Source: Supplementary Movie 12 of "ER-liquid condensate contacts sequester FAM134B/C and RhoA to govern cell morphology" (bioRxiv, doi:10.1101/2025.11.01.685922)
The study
The authors use mouse pancreatic ductal adenocarcinoma (PDAC, KPC) cells to study proteins that interact with the ER-phagy receptors FAM134B and FAM134C, including PRKAR1A, a cAMP-binding protein known as a subunit of PKA, and how cells respond to raised cAMP.

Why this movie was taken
It belongs to a 3D invasion assay comparing wild-type and knockout spheroids with or without forskolin (FSK), which raises cAMP. Here a spheroid of Prkar1a-knockout cells is embedded in type I collagen; FSK (40 µM) is present for the final 20 h, per the legend. Single-panel Incucyte brightfield, 4x lens, no fluorescent marker. Frames are 4 h apart; the legend says 40 h in total, but the last usable frame reads 1 d 8 h. The elapsed-time clock is bottom right. Scale bar 1 mm; field 4.34 x 3.25 mm.

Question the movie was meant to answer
How do the spheroid and its cells behave in the collagen over time when Prkar1a-knockout cells are given forskolin?

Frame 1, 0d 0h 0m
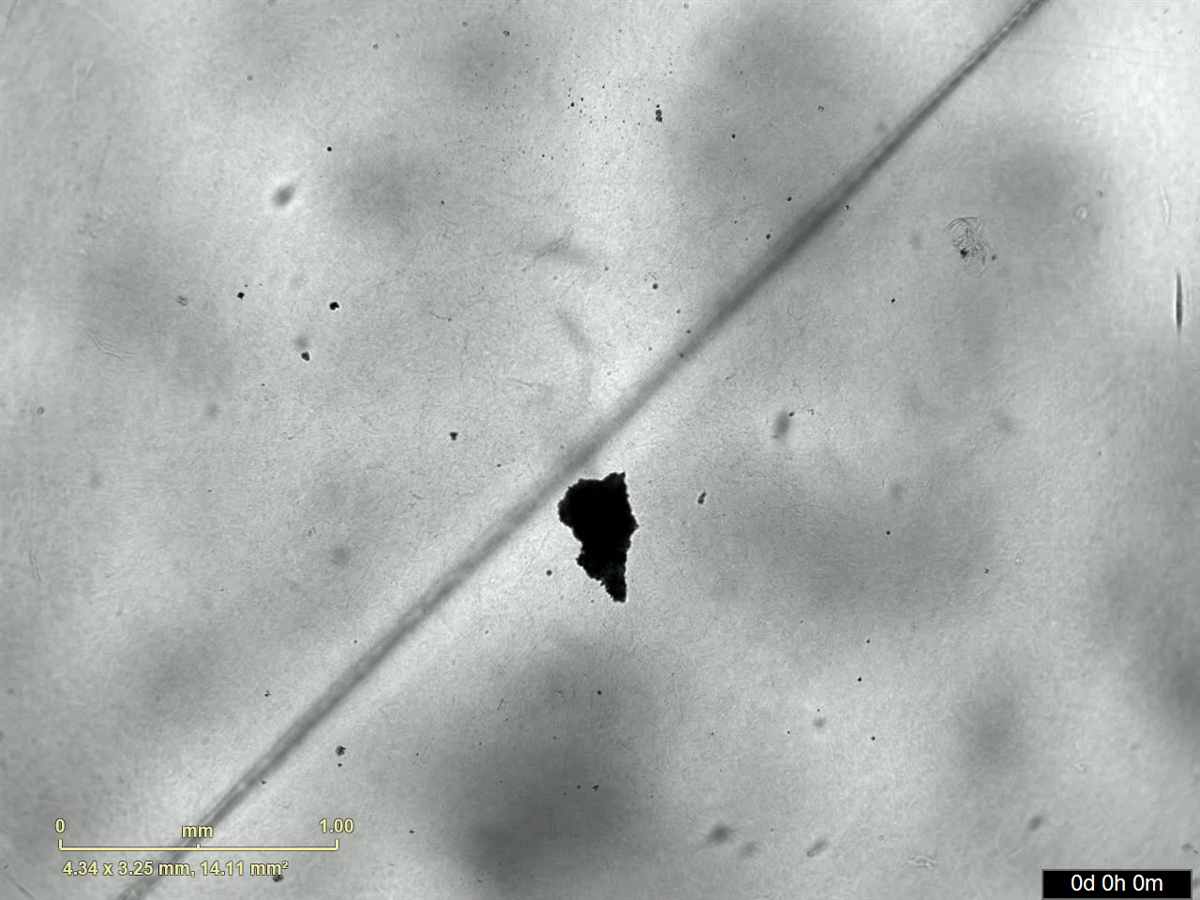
Pancreatic cancer cells lacking PRKAR1A are packed into a compact aggregate inside type I collagen, a stand-in for the fibrous stroma that PDAC cells invade. In such gels, cells at the rim typically grip fibrils through integrins, pull on them with actomyosin, and move outward as single cells or as strands that keep their cell-cell junctions, often widening the path with matrix proteases. Growth can also enlarge the aggregate, so spreading is not purely migration.

Forskolin activates adenylyl cyclase and raises cAMP. Normally cAMP binds PKA regulatory subunits such as PRKAR1A and frees the catalytic subunits, which can alter contractility, adhesion and gene expression. Without PRKAR1A, PKA may already be less restrained, though other regulatory subunits could compensate. The experiment therefore asks how these cells invade when cAMP rises; the legend places forskolin only in the final 20 h, so it is presumably absent now.

At the start the cells have not visibly invaded. The aggregate is about 0.45 mm long and 0.3 mm wide, thick enough to block transmitted light, and its edge is sharp, with no strands entering the collagen. Its angular, tapered outline suggests uneven compaction or distortion during embedding, and its short bumps are probably surface cells or small clusters.

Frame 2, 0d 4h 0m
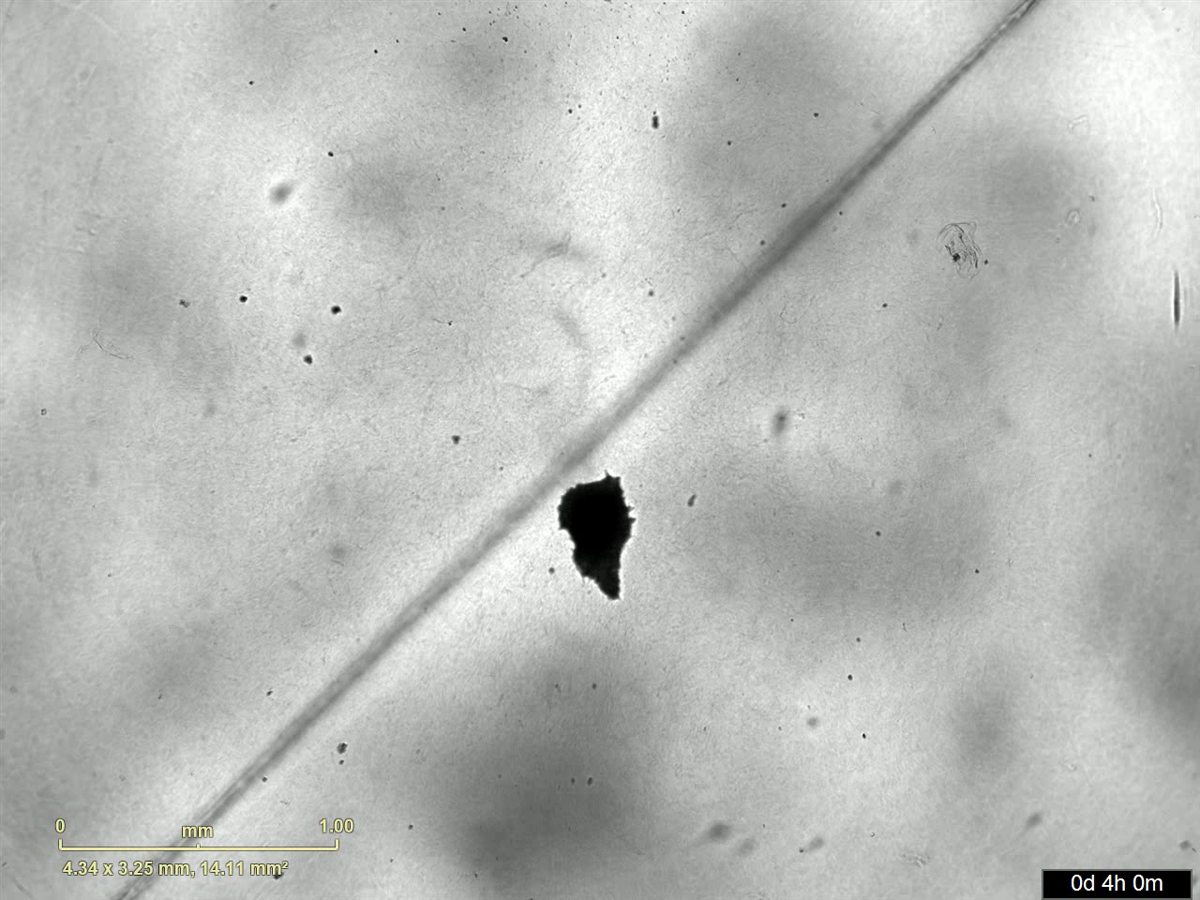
The rim cells have begun to engage the collagen: the earlier low bumps are giving way to sharp points, roughly 20-35 µm long, along the upper tip and both flanks. These are probably leading cells or their protrusions gripping fibrils, though individual cells cannot be resolved. None has detached, and no multicellular strand has formed.

The matrix is drawing in. Relative to the aggregate, particles on all sides have moved about 20 µm toward it, and those more than 1 mm away have moved as far as those nearby. A local pull by rim cells should fade with distance, slowly if fibres stiffen and carry force far (PMC7192581), whereas uniform gel shrinkage should grow with distance. A flat profile suggests both, so actomyosin pulling through integrins is likely but not shown. Compaction of the aggregate itself may also pull: in glioblastoma spheroids collagen is drawn in before cells migrate out (PMC11069407).

The aggregate has not grown; its dark area is about 8% smaller, its contour between the points smoother and its tapered end slightly drawn in, suggesting compaction. With forskolin presumably still absent, this is baseline behaviour of the knockout cells.

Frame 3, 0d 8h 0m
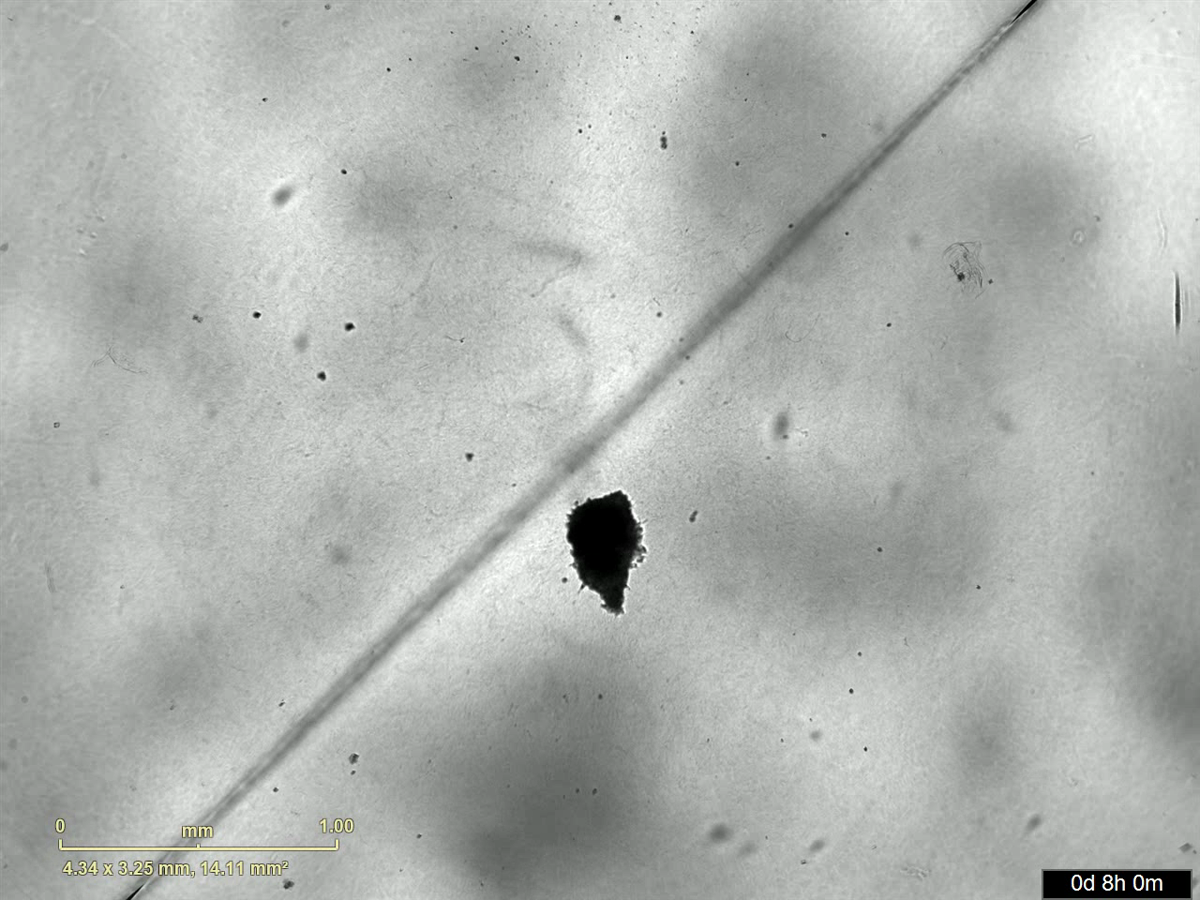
The rim cells are extending into the collagen from more of the surface. Fine spikes now line both flanks, a few reaching roughly 30-40 µm, while small rounded knobs bulge from one flank, probably cells or clusters loosening from the mass. The prominent point at the blunt end has gone, so these protrusions may be exploratory and reversible. No cell is clearly detached, and no multicellular strand has formed.

The aggregate and gel particles have shifted together by about 60 µm while marks that appear to be on the plate stayed put. This is gel sliding, not spheroid migration. Relative to the aggregate, particles on opposite sides still moved about 15-25 µm inward, consistent with continued cell traction, though bulk gel shrinkage remains possible.

The body has become more rounded through its middle without lengthening or widening appreciably, suggesting cells rearranging under tension more than growth. This still presumably precedes forskolin.

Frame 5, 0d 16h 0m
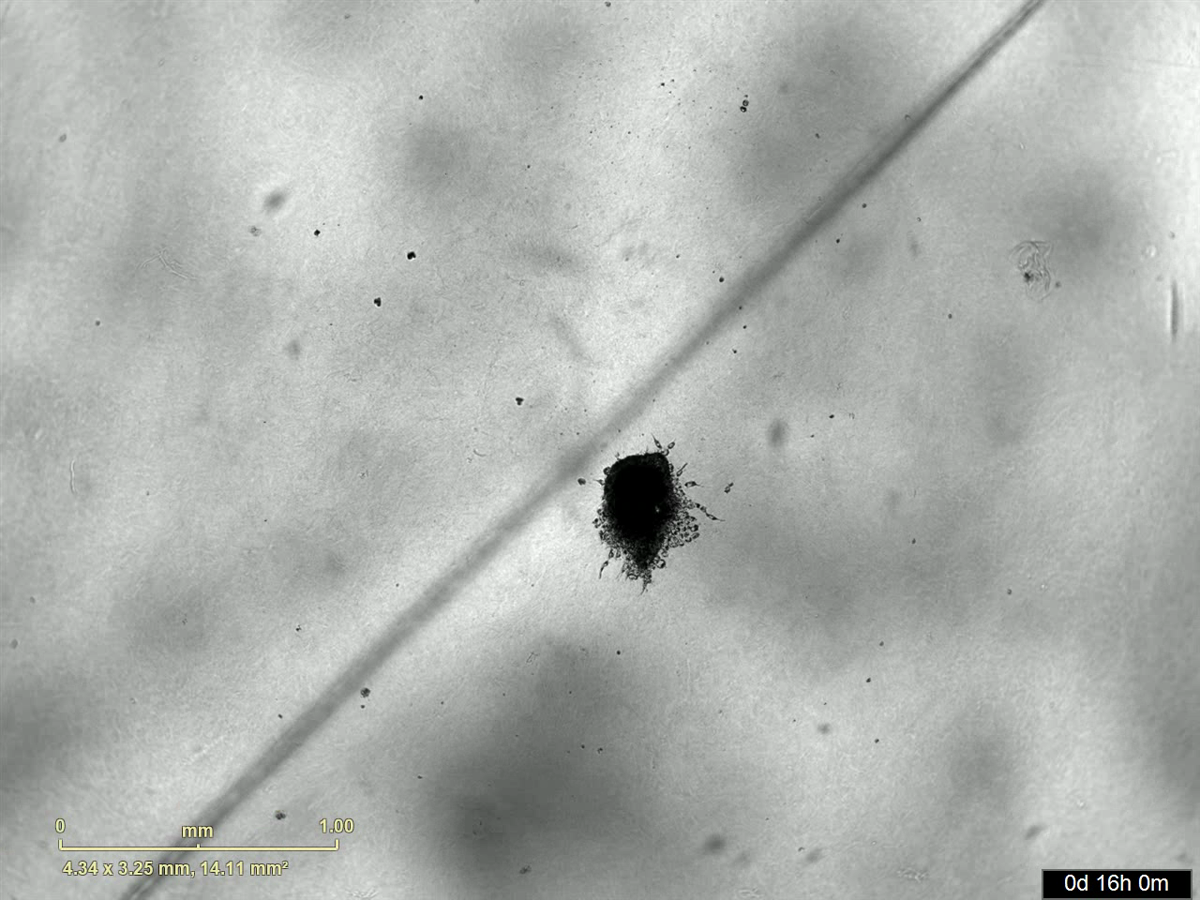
The knockout cells have moved from probing the collagen to invading it. At 12 h their fringe was only loosening; now individual cells surround much of the aggregate: spindle-shaped cells with thin processes point outward at the blunt end, a loose fan of rounder cells spreads from one flank, and a thin chain of elongated cells reaches about 0.15 mm from the dense core. This mix suggests weakened cell-cell cohesion, with some cells probably following one another along a shared path. The tapered half has become translucent as its cells separate. The spheroid with its fringe covers about 45% more area than at 8 h while the opaque core is only about 10-15% larger, so dispersal explains most of the spread, although division may add cells.

The gel slid by about 0.2 mm and turned by 6-7°, carrying the aggregate with it. From 12 to 16 h its particles moved slightly outward, so the earlier inward draw was interrupted, probably by the gel itself swelling or relaxing. The isolated body beyond the fan matches an earlier particle. A small body about 75 µm off the opposite flank has no visible counterpart at 12 h and may be the first detached cell.

By the 40 h schedule, forskolin starts near 20 h, making this baseline invasion.

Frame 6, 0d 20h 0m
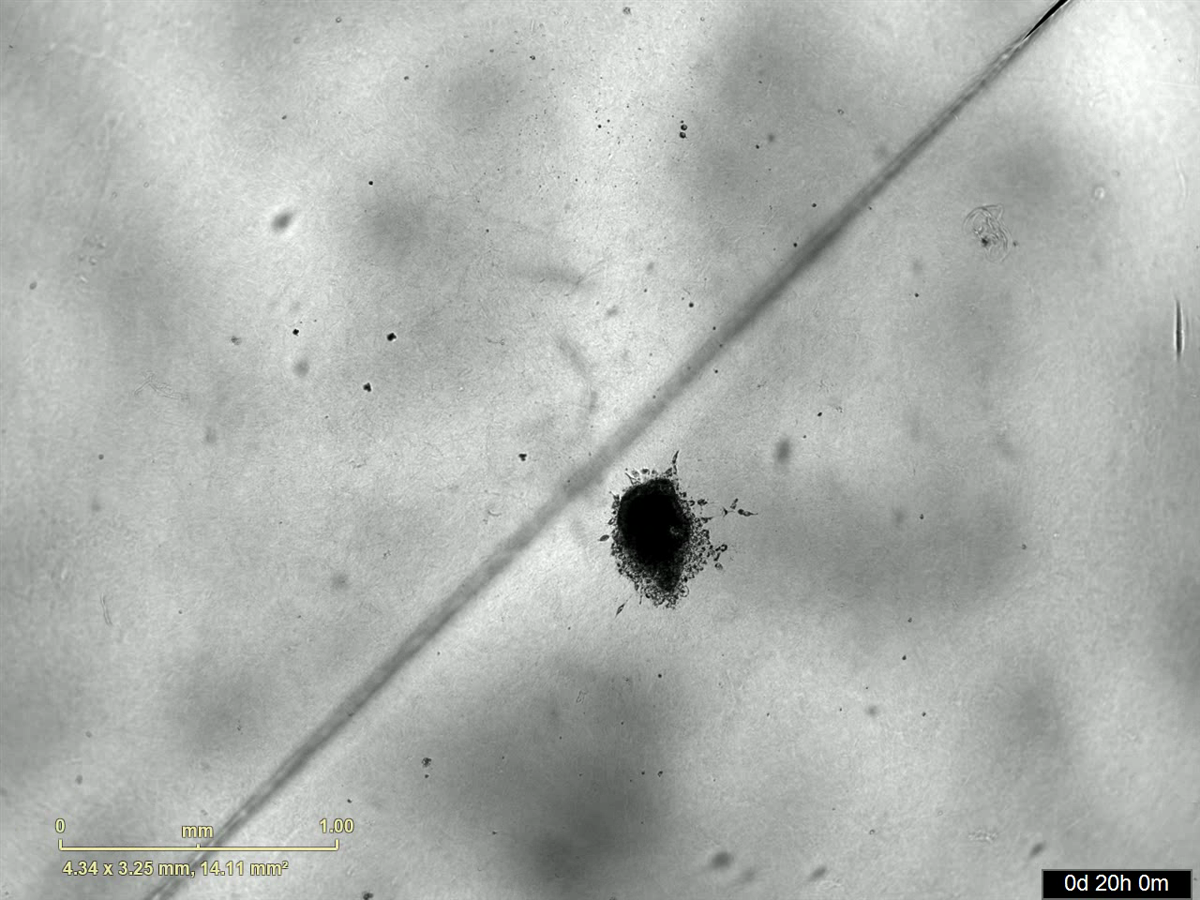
The knockout cells are completing the step from invasion to escape. A spindle-shaped cell near the tapered end now has clear collagen behind it. On the flank where the chain grew, elongated leaders sit about 0.25 mm from the core, roughly 0.1 mm beyond where the gel would have carried the earlier tip. Gaps and thin links have opened behind them, so the chain is probably breaking into loosely connected cells rather than advancing as a cohesive strand. The body I called a particle lies within 15 µm of where gel rotation would carry it, now beside the chain, so I do not count it as an escapee.

Loosened cells now fringe nearly the whole rim, while the opaque core keeps its size. Among them, at the tapered end, are several large rounded bodies with clear centres, one about 45 µm across: swollen cells, small clusters around a cavity, or dying cells.

The gel turned back by about 11°, and particles moved some 20-40 µm inward. Part of that reverses the gel's outward relaxation at 16 h, so it is weak evidence for cell traction.

On the 40 h schedule, this is the last pre-forskolin baseline.

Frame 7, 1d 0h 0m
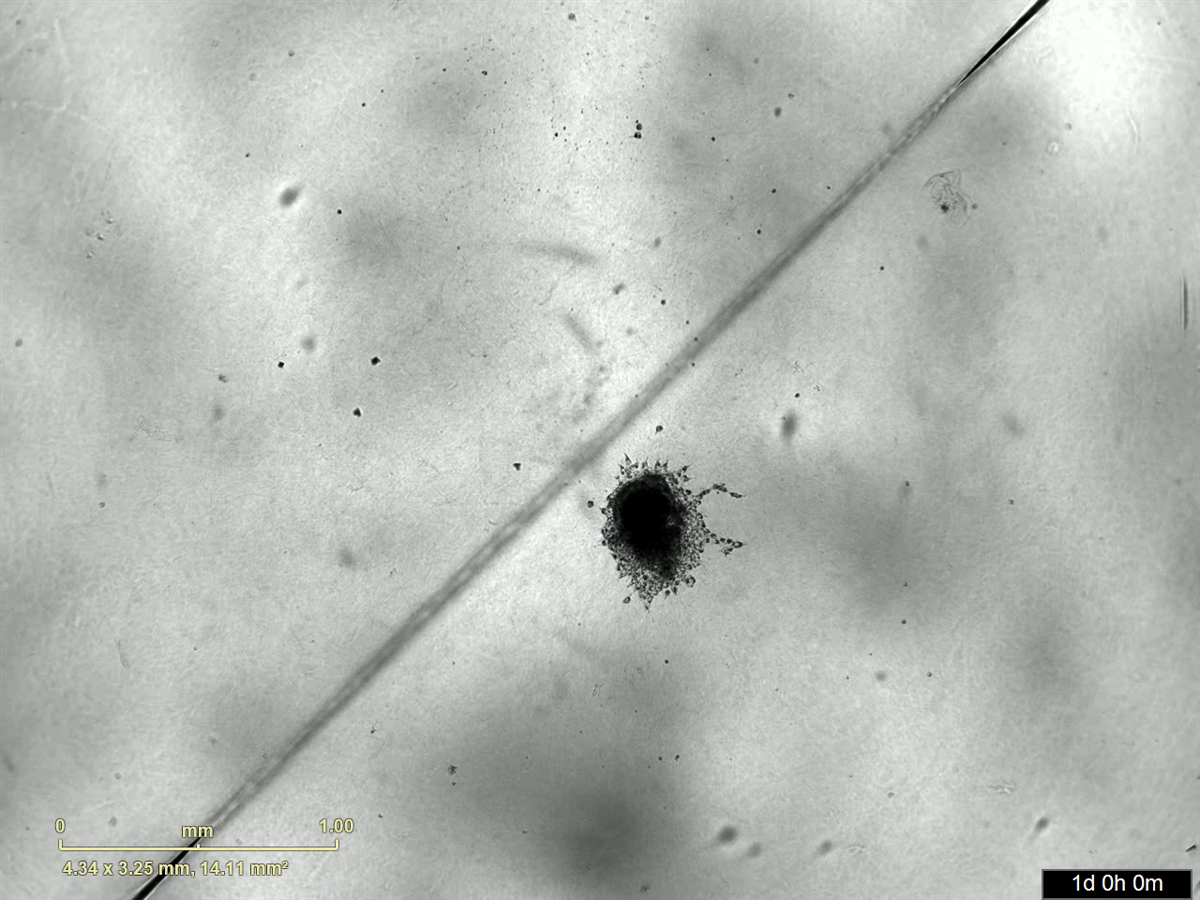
The knockout cells keep invading, now largely as followers along shared paths. On the flank with the first chain, cells have filled most of the earlier gaps, making a beaded strand whose tip has hardly advanced relative to the gel; the particle beside the chain is probably now one of the beads. Below it, a second strand reaches roughly 90 µm beyond the cells that were there. This weakens my reading that the chain was breaking up: contacts or collagen tracks probably keep these cells together, loosely.

Single cells escape too. A rounded cell beyond the blunt end, where the gel carried no visible body before, is probably the long spindle seen there earlier; it has about 0.1 mm of clear collagen behind it. The spindle near the tapered end appears to have rounded up while neighbours closed the gap. The large clear-centred body is still in the rim but has edged outward. The dense core is finally shrinking as its tapered half becomes granular, so the mass is feeding the loose fringe.

Forskolin has been present for about 4 h on the 40 h schedule. It has not halted invasion, but without an untreated control this frame cannot show whether cAMP changed its pace or mode.

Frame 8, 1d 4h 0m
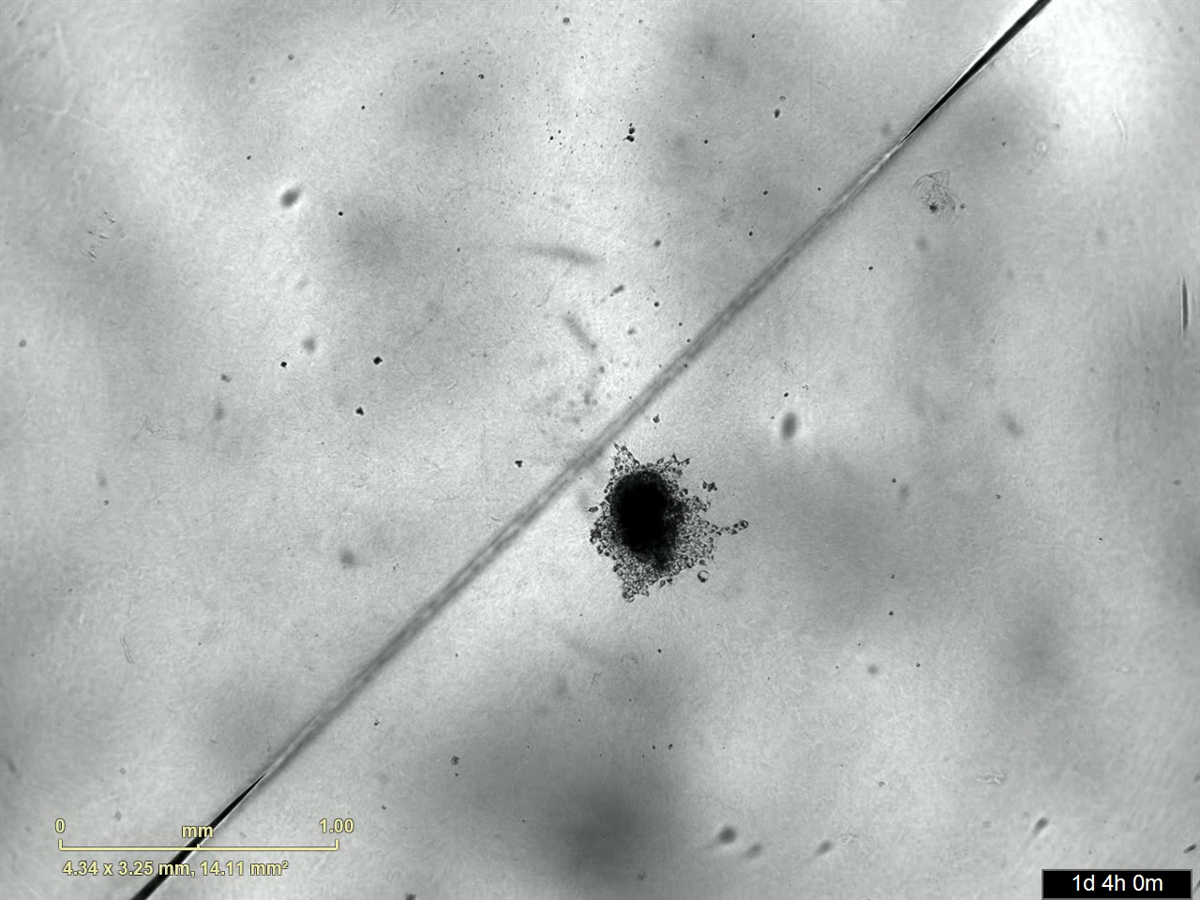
The knockout cells are reorganising while still advancing. Most of the separate spindles at the blunt end have given way to two clustered lobes, and loosened cells have filled a broad wedge behind the lower strand, widening the spheroid and its fringe from about 0.36 to 0.45 mm. The strands behave differently: the upper one has broken, leaving a small clump, probably including the trapped particle, cut off from the mass and about 85 µm short of the former tip, while the lower one has gained roughly 35 µm as a file of rounder cells. Retraction is likelier than loss of the leaders, but a 4 h gap cannot exclude death.

The large clear-centred body has probably left the rim: one of the same size now sits free beside the flank, about 60 µm farther out than the gel would have carried the rim body. The rounded cell beyond the blunt end has also moved about 30 µm outward while the gel moved inward, and its outline has changed, so it is probably a migrating cell.

In other PDAC lines, raising cAMP with forskolin and a phosphodiesterase inhibitor slows migration, stops ruffling and strips paxillin from focal adhesions through PKA (PMC3898478). Forskolin would be about 8 h in, but rounded cells were in the fringe before it, so attribution remains a guess.

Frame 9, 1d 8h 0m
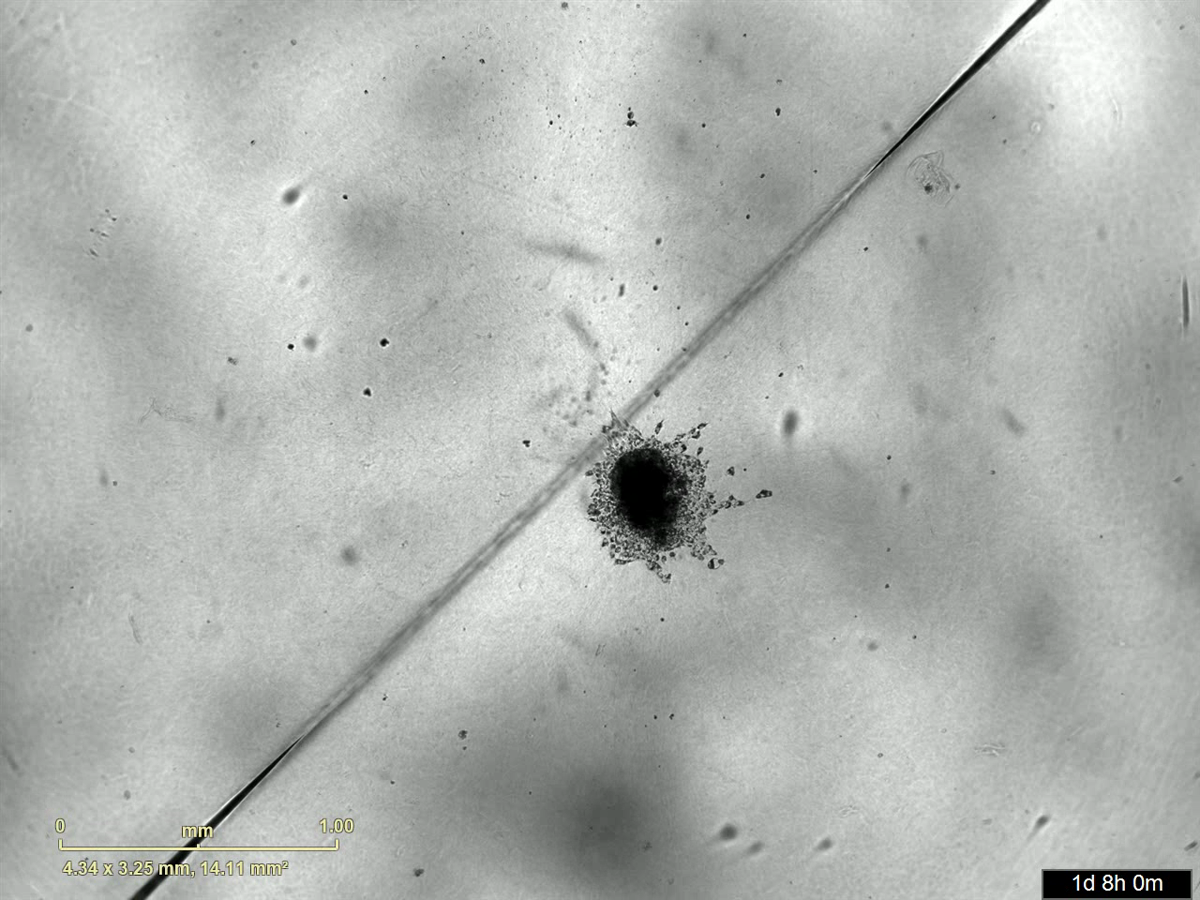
The knockout cells have gone back to extending into the collagen, so the rounding 4 h earlier was largely temporary. At the blunt end, spindle-shaped cells and pointed strands again project outward, one about 70 µm farther from the core than its lobe. In the lower strand, an elongated leader has advanced roughly 90 µm, leaving followers behind a thin, stretched link.

The large rounded body, or one like it, now caps a short new strand and has pointed ends around its clear centre, so it is more likely living cells around a vacuole or cavity than debris. Of the cut-off clump, one compact body remains, about 70 µm beyond where the gel would have carried it, so it is probably a cell moving outward; the rest may have rejoined the mass or been lost. The cell beyond the blunt end again moved outward, by about 25 µm relative to the gel, and remains separate.

Loosened cells surround the core more evenly, and nearby particles moved about 15-25 µm inward, with distant ones moving as much, so gel-wide shrinkage probably adds to any traction. About 12 h into forskolin, invasion persists, weakening my suggestion of cAMP-driven retraction. Without matched controls, slowing or stimulation cannot be judged.

